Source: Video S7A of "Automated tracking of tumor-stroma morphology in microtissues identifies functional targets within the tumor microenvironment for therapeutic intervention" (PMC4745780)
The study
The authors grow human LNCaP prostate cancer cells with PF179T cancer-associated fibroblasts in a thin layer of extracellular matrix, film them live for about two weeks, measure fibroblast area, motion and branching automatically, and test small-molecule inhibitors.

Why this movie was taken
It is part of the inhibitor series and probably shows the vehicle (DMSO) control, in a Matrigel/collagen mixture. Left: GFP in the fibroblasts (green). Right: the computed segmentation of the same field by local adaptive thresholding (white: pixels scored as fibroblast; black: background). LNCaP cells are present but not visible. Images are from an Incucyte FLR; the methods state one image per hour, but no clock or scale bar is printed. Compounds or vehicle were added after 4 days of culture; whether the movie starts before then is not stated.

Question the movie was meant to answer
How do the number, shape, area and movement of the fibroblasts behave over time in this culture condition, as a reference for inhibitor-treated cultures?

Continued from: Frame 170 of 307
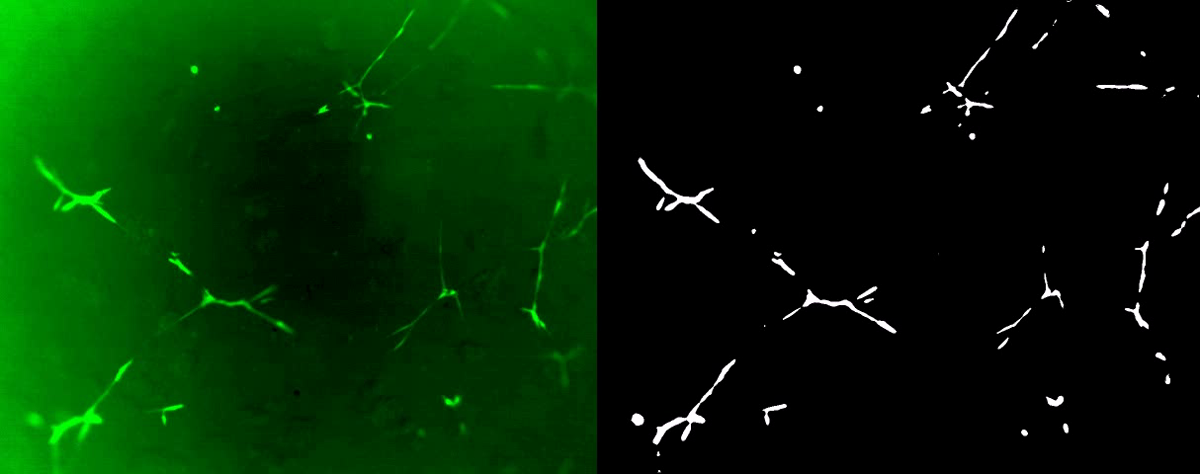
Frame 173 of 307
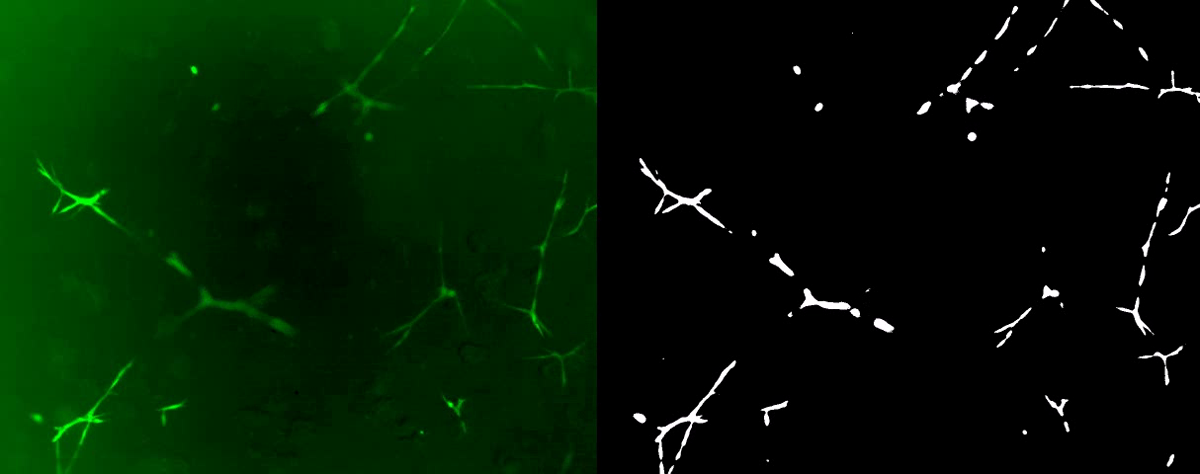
Some fibroblasts begin extending fine processes again within about three hours of the disturbance, if imaging was hourly. The far-left cell sends a faint, straight process from its inner arm toward the three-pronged cell's detached segment by frame 171, and it reaches further at frame 172. The small crescent-shaped cell in the lower right opens into a branched form. The upper-right process advances step by step at its free tip and regains much of its lost length by frame 173, as does the inward arm of the lower right-margin cell. Such progressive regrowth supports a real retraction followed by recovery. Main arms survived, so actin-driven tips can probably regrow from anchored arms, perhaps along matrix already aligned by traction. The two compact upper-left cells show little such recovery.

Focus also changes: the three-pronged and upper-centre cells blur as right-margin branches sharpen, and the fine tips on the far-left cell's outer arm, which appear only at frame 173, may have existed unseen. Mask gaps in the blurred cells are therefore not breaks in the cells.

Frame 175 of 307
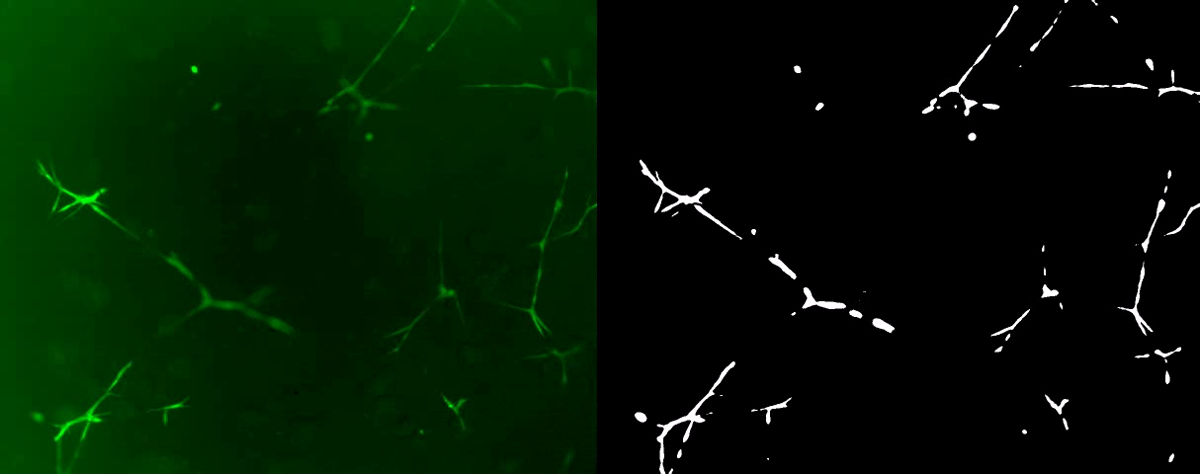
The fibroblasts keep their main arms while rebuilding fine processes, and the far-left and three-pronged cells are now linked by an almost continuous strand. When both sharpen at frame 174, the far-left cell's thin inner process reaches the forked end of the three-pronged cell's arm. The strand dims again at frame 175 as that arm blurs, so this is focus rather than retraction. The two processes probably follow the same traction-aligned matrix, though touching in projection does not prove a junction.

The clearest growth is in the small angular cell beside the lower-left group, which has drawn out thin tips at both ends by frame 175, about two hours if imaging was hourly. Fine spikes also fan out from the far-left cell's outer arm and body, probably actin-driven probing of the gel, although refocusing may reveal some.

The lower of the two compact upper-left cells was a smooth dot in the equally sharp frame 170 and is slightly tapered at frame 174, so it really rounded and is probably beginning to extend again.

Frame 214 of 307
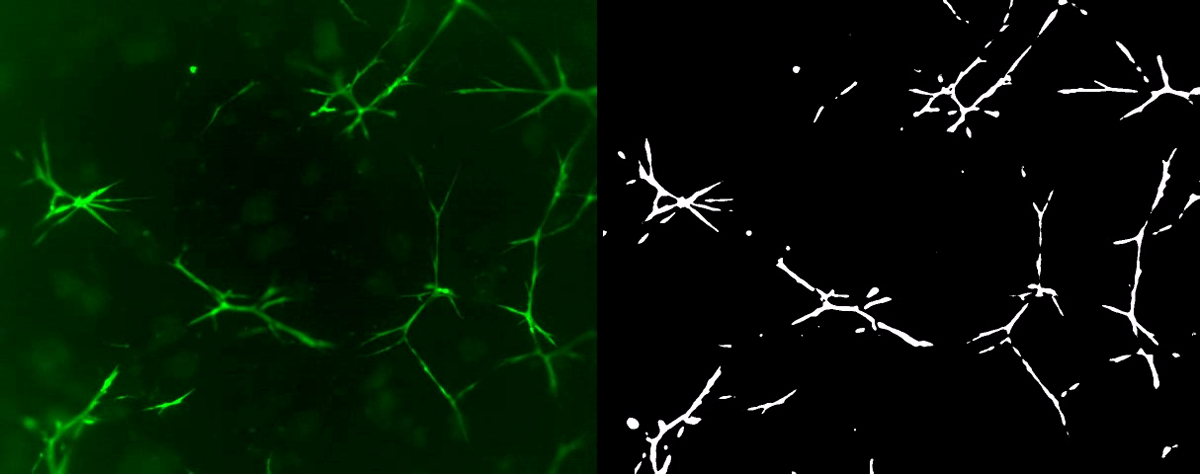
The fibroblasts now appear to divide as well as branch, over about 39 hours if imaging was hourly. The small angular cell shortens at frame 200 and becomes a bright sphere at 201. By 202 it has two bright bodies, which separate along its former axis at 203-204 and then lie in line. The lower compact upper-left cell, which re-extends into a spindle by about frame 195, rounds brightly at 204 with thin processes still attached; from about frame 208 two bodies move apart along the spindle. Rounding for one image followed by paired bodies fits mitosis, although no nuclear marker confirms it. In other 3D gels, dividing fibroblast-like cells also separate along their long axis, some keeping anchored processes (PMC4872764).

Branching continues. The right-centre cell lengthens its upward process, which forks by frame 195, and its downward arm meets a process from the small lower-right cell by frame 207, probably along traction-aligned collagen; a junction is unproven. The strand between the far-left and three-pronged cells breaks again by frame 201: the far-left cell grows a fan of spikes while the three-pronged cell shifts outward, suggesting slow migration. Better focus exaggerates some new branching. Faint rounded patches between the fibroblasts also enlarge, probably unlabelled LNCaP clusters, as companion phase-contrast films show such clusters growing.

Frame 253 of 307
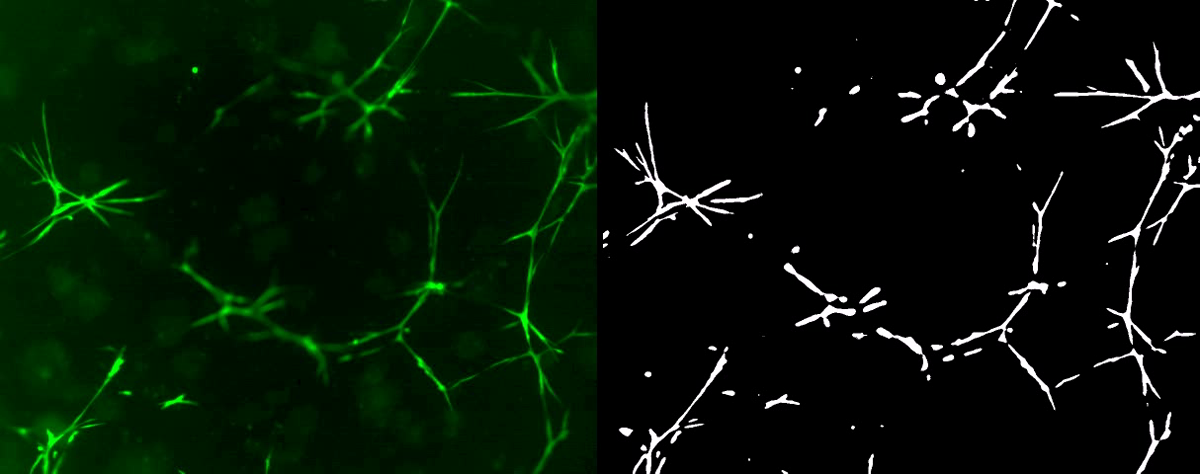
The fibroblasts are now lining up their separate arms into a chain, after a period of mainly individual branching. The three-pronged cell's leading arm and the right-centre cell's lower-left process close their gap by frame 227, within about 13 hours if imaging was hourly, and stay aligned through frame 253. The lower-right cell also extends toward the right-margin group, where arms lengthen and fork. Such alignment probably reflects traction-ordered collagen guiding opposing tips; its persistence hints at mutual anchorage, but projection cannot prove a junction, and some processes seem to run side by side.

The far-left cell grows a long, straight process away from the three-pronged cell, mostly after frame 233, and their gap remains open. Cell bodies barely move, so the three-pronged cell's earlier outward shift has not become sustained migration. The upper-left pair of bodies stays apart on one spindle, while the pair from the angular cell stays close together in a small branched outline. A short rod left by the lower-left strand's side branch stays isolated near them, either a small cell or a shed fragment.

No haze jump or abrupt tip loss occurs, which fits a link between the earlier retractions and handling. Mask breaks in the blurred three-pronged cell reflect focus.

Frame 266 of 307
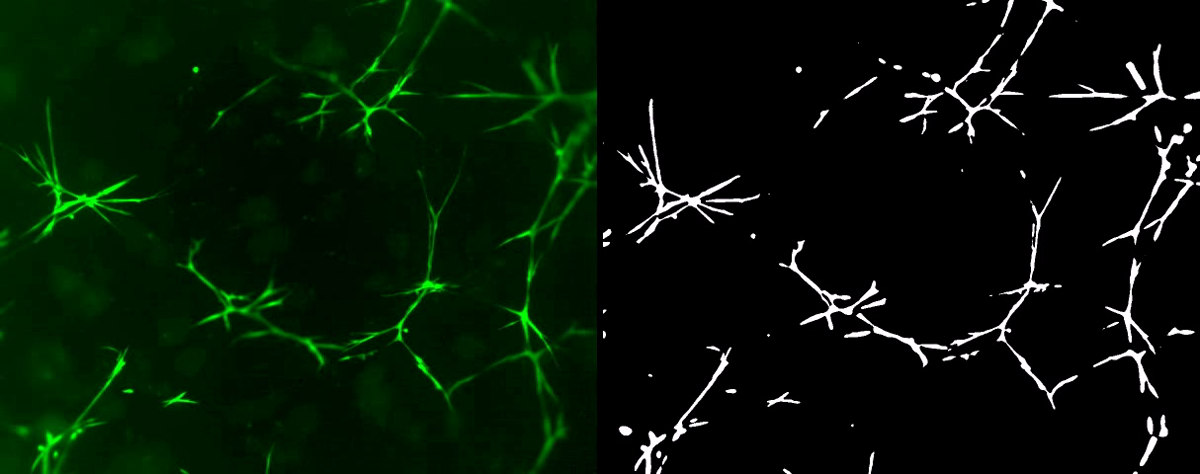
The fibroblast network is now holding its shape: over about 13 hours, if imaging was hourly, bodies and main arms stay in place, and I see no clear division or cell loss. The chain from the three-pronged cell through the right-centre and lower-right cells persists, as do the far-left cell's long straight process and its gap to the three-pronged cell. Traction and matrix attachment are probably near balance, with arms held along aligned collagen, although neither force nor fibres are seen.

The one possible growth is at the three-pronged cell's end facing the far-left cell, where a faint knob becomes a small hooked tip. It may be probing the gel, but sharper focus at frame 266 could also explain it. That focus also shows thin processes overlapping side by side between the three-pronged and right-centre cells, so they meet by overlap at least as much as end to end. Meanwhile right-margin cells blur, and their mask breaks without real retraction.

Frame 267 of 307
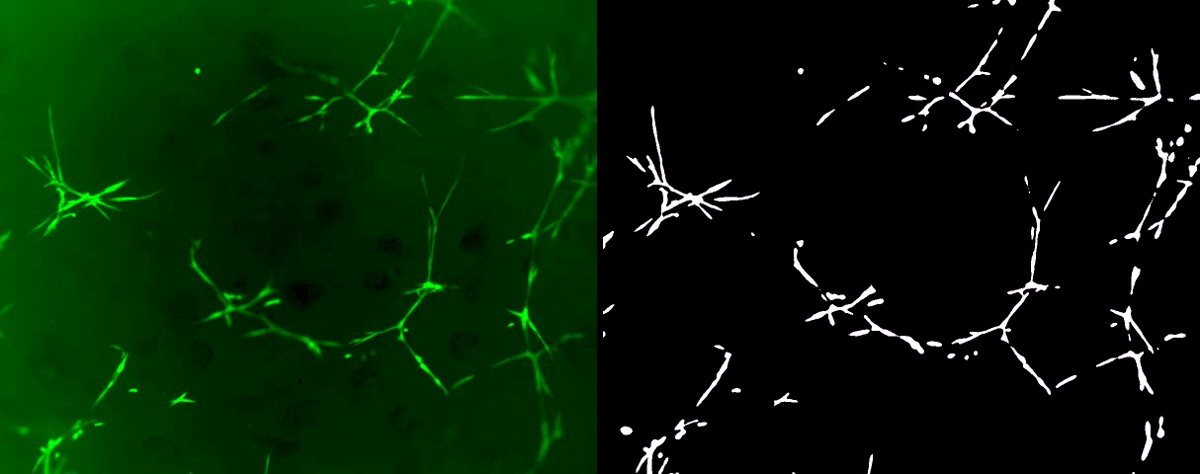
The fibroblasts pull in or thin many of their finest processes in one frame, as at frames 97 and 169, while cell bodies and main arms stay in place. The three-pronged cell loses a small side prong at its end facing the far-left cell, and the far-left cell loses the fine forked tip of its inner arm. The lower-left strand and the chain of overlapping processes become beaded. Brief cooling or fluid shear probably favours actomyosin contraction at weakly anchored tips, though brighter haze and refocusing exaggerate the losses and break up the mask.

The haze jump suggests another medium change. Dark, round patches now stand out in it where some faint glowing ones lay before. They are larger than the dark specks at frame 4 and are probably unlabelled LNCaP clusters displacing fluorescent medium; companion phase-contrast films show clusters enlarging over the same days, though nothing here labels them.

This jump comes 98 frames after the last, about four days at hourly imaging, so the handling does not follow a fixed interval.

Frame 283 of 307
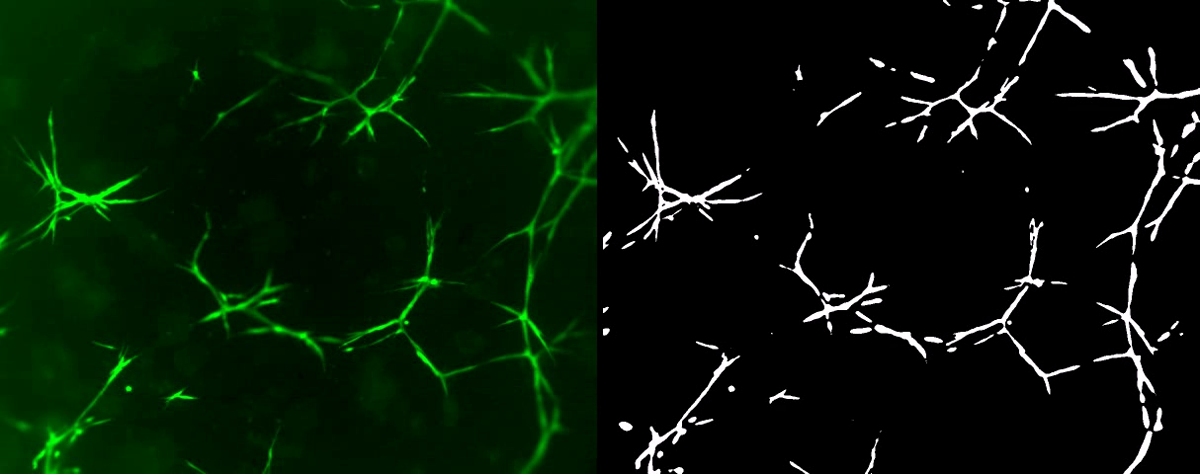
The fibroblasts recover from the disturbance within hours, but regrowth and retraction now occur side by side. Over about 16 hours, if imaging was hourly, the three-pronged cell extends its hooked end into a longer, thin process, mostly after frame 275, and adds a small spike at the bend. The small round upper-left cell sprouts fine tips from frame 275, so it was alive and still able to spread. The far-left cell lengthens its outer spikes, and the lower-right arm becomes nearly continuous with the right-margin group, though contact is unproven.

By contrast, the right-centre cell loses its long upward fork between frames 272 and 275, leaving beads beyond a shortened stalk. Its body stays sharp and the loss persists, so real retraction is likely, probably through failed tip adhesion and actomyosin pulling; thinning and breakage are possible.

As haze clears, faint glowing patches return where dark ones stood, consistent with unlabelled cell clusters but not identifying LNCaP.

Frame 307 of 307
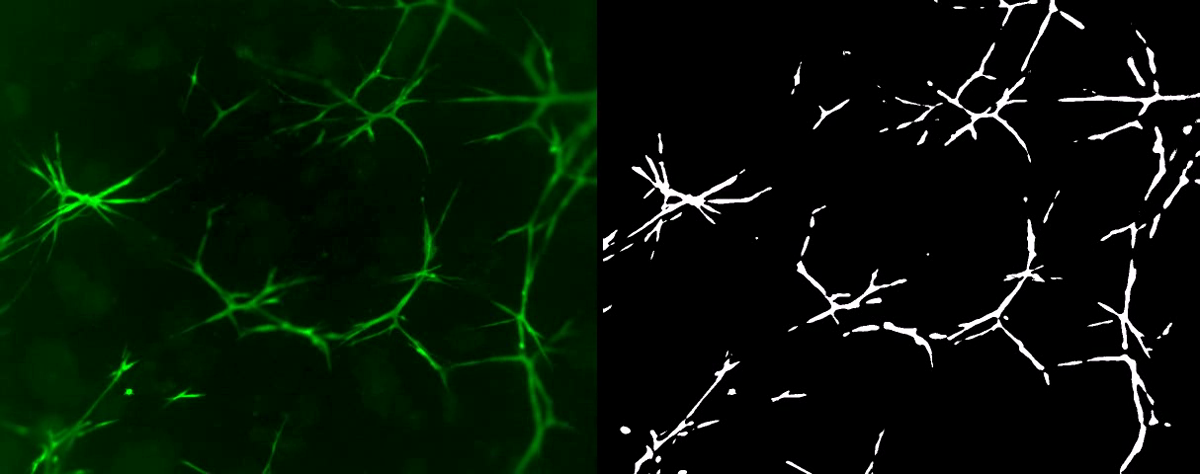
The fibroblasts end the movie still exchanging old processes for new ones while bodies and main arms stay largely anchored. Over about 24 hours, if imaging was hourly, the right-centre cell resolves its looped, beaded tip into a fork by about frame 289, then extends one branch outward through frame 307, so its retraction was reversible. A bead beyond the stalk stays put, probably a fragment left behind when the old process withdrew. An upper-centre arm grows toward that bead, perhaps along the same aligned matrix.

The small upper-left cell elongates, while the neighbouring spindle shortens its long process and gains a third prong facing it. The far-left cell's tall outer spike becomes beaded at frame 289 and withdraws by 298, leaving a fragment, but a shorter spike stands there again by frame 307; other arms lengthen meanwhile. Probably actin-driven extension and actomyosin retraction remain balanced across each cell. Mask breaks along the right margin mainly follow blurring and dimming.

Across the movie, the surviving fibroblasts gained area about fivefold, mostly by elongating and branching, with a few apparent divisions adding cells. This is probably the vehicle baseline: slow network building, limited migration and proliferation, and brief, recoverable retractions.

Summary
The GFP-labelled fibroblasts convert from scattered round cells into a sparse, branched network, probably by pairing actin-driven extension with integrin anchorage and actomyosin traction; none of these molecules is imaged. Times assume hourly frames. For the first day the cells stay mostly rounded, early protrusions often pull back, and the whole field draws inward by about 2%, probably gel settling (frames 1-27). Between about 15 and 95 hours some cells elongate in place, while compact, isolated cells lose their GFP signal and probably die. From about day 4 the survivors lengthen, branch and repeatedly replace processes, while most bodies barely move. Fine processes retract or thin at frames 97, 169 and 267 (about 96, 168 and 266 hours), each time with a jump in haze that suggests medium handling; defocus exaggerates the losses. A similar haze jump at frame 4 finds the cells still round. Main arms hold, and outgrowth resumes within hours to about a day. Two cells round up and then show paired bodies near 200 hours, probably divisions. Opposing arms align by 226 hours into a chain, which largely persists to 306 hours. Faint patches that enlarge between the fibroblasts are probably LNCaP clusters.

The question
The movie answers this partly. Shape is clearest: round cells at frame 1 become spindles by frame 66 and branched cells by frames 166-307. Segmented area stays roughly flat to about frame 105, then rises about fivefold, mainly through elongation and branching, although haze and focus alter the mask. Movement is mostly process extension and retraction, with only hints of slow body migration (frames 140-166 and 201-214). Number is poorly resolved: the mask falls from about 70 objects to fewer than 40 at frame 97 as cells disappear or merge, then climbs to about 100 mainly because processes break into fragments. Two probable divisions (frames 200-214) and a doubtful third (frames 150-156) show that proliferation is not absent; others may have been missed. In a companion film of the inhibitor series, segmented area falls by about 60% at the same day-4 haze jump and later vanishes. That contrast supports reading this movie as the vehicle control, but without replicates or confirmed treatment it is only a probable baseline.

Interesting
1. Early fates diverge: some round cells spread, while isolated compact ones fade (frames 17-96). This could reflect death from failed anchorage, perhaps reduced by neighbours. Loss of signal is fairly certain; the cause is not. Track each cell with a death dye and caspase reporter, varying seeding density and blocking β1-integrin.

2. Fine tips retract together while main arms survive (frames 97, 169, 267). Thin tips may be more weakly anchored and more sensitive to cooling or shear. Stepwise regrowth after frame 169 makes real retraction likely. Log handling times, compare mock handling, temperature change and gentle flow in focus-corrected stacks, and test ROCK or myosin II inhibition.

3. Two elongated cells round up for about one image, then show two bodies along their former axis (frames 200-214). Other work links division axis to cell shape in collagen (PMC4872764). Division is likely but unconfirmed. Add a nuclear marker and image every ten minutes, comparing axis with collagen alignment.

4. Separate arms align into a lasting chain (frames 227-307), whereas the far-left strand repeatedly breaks. Traction-aligned collagen may guide tips and stabilise some tracks. Alignment is clear; guidance and contact are guesses. Combine collagen second-harmonic imaging with confocal N-cadherin staining, then cut one arm by laser and watch for recoil in its partner.

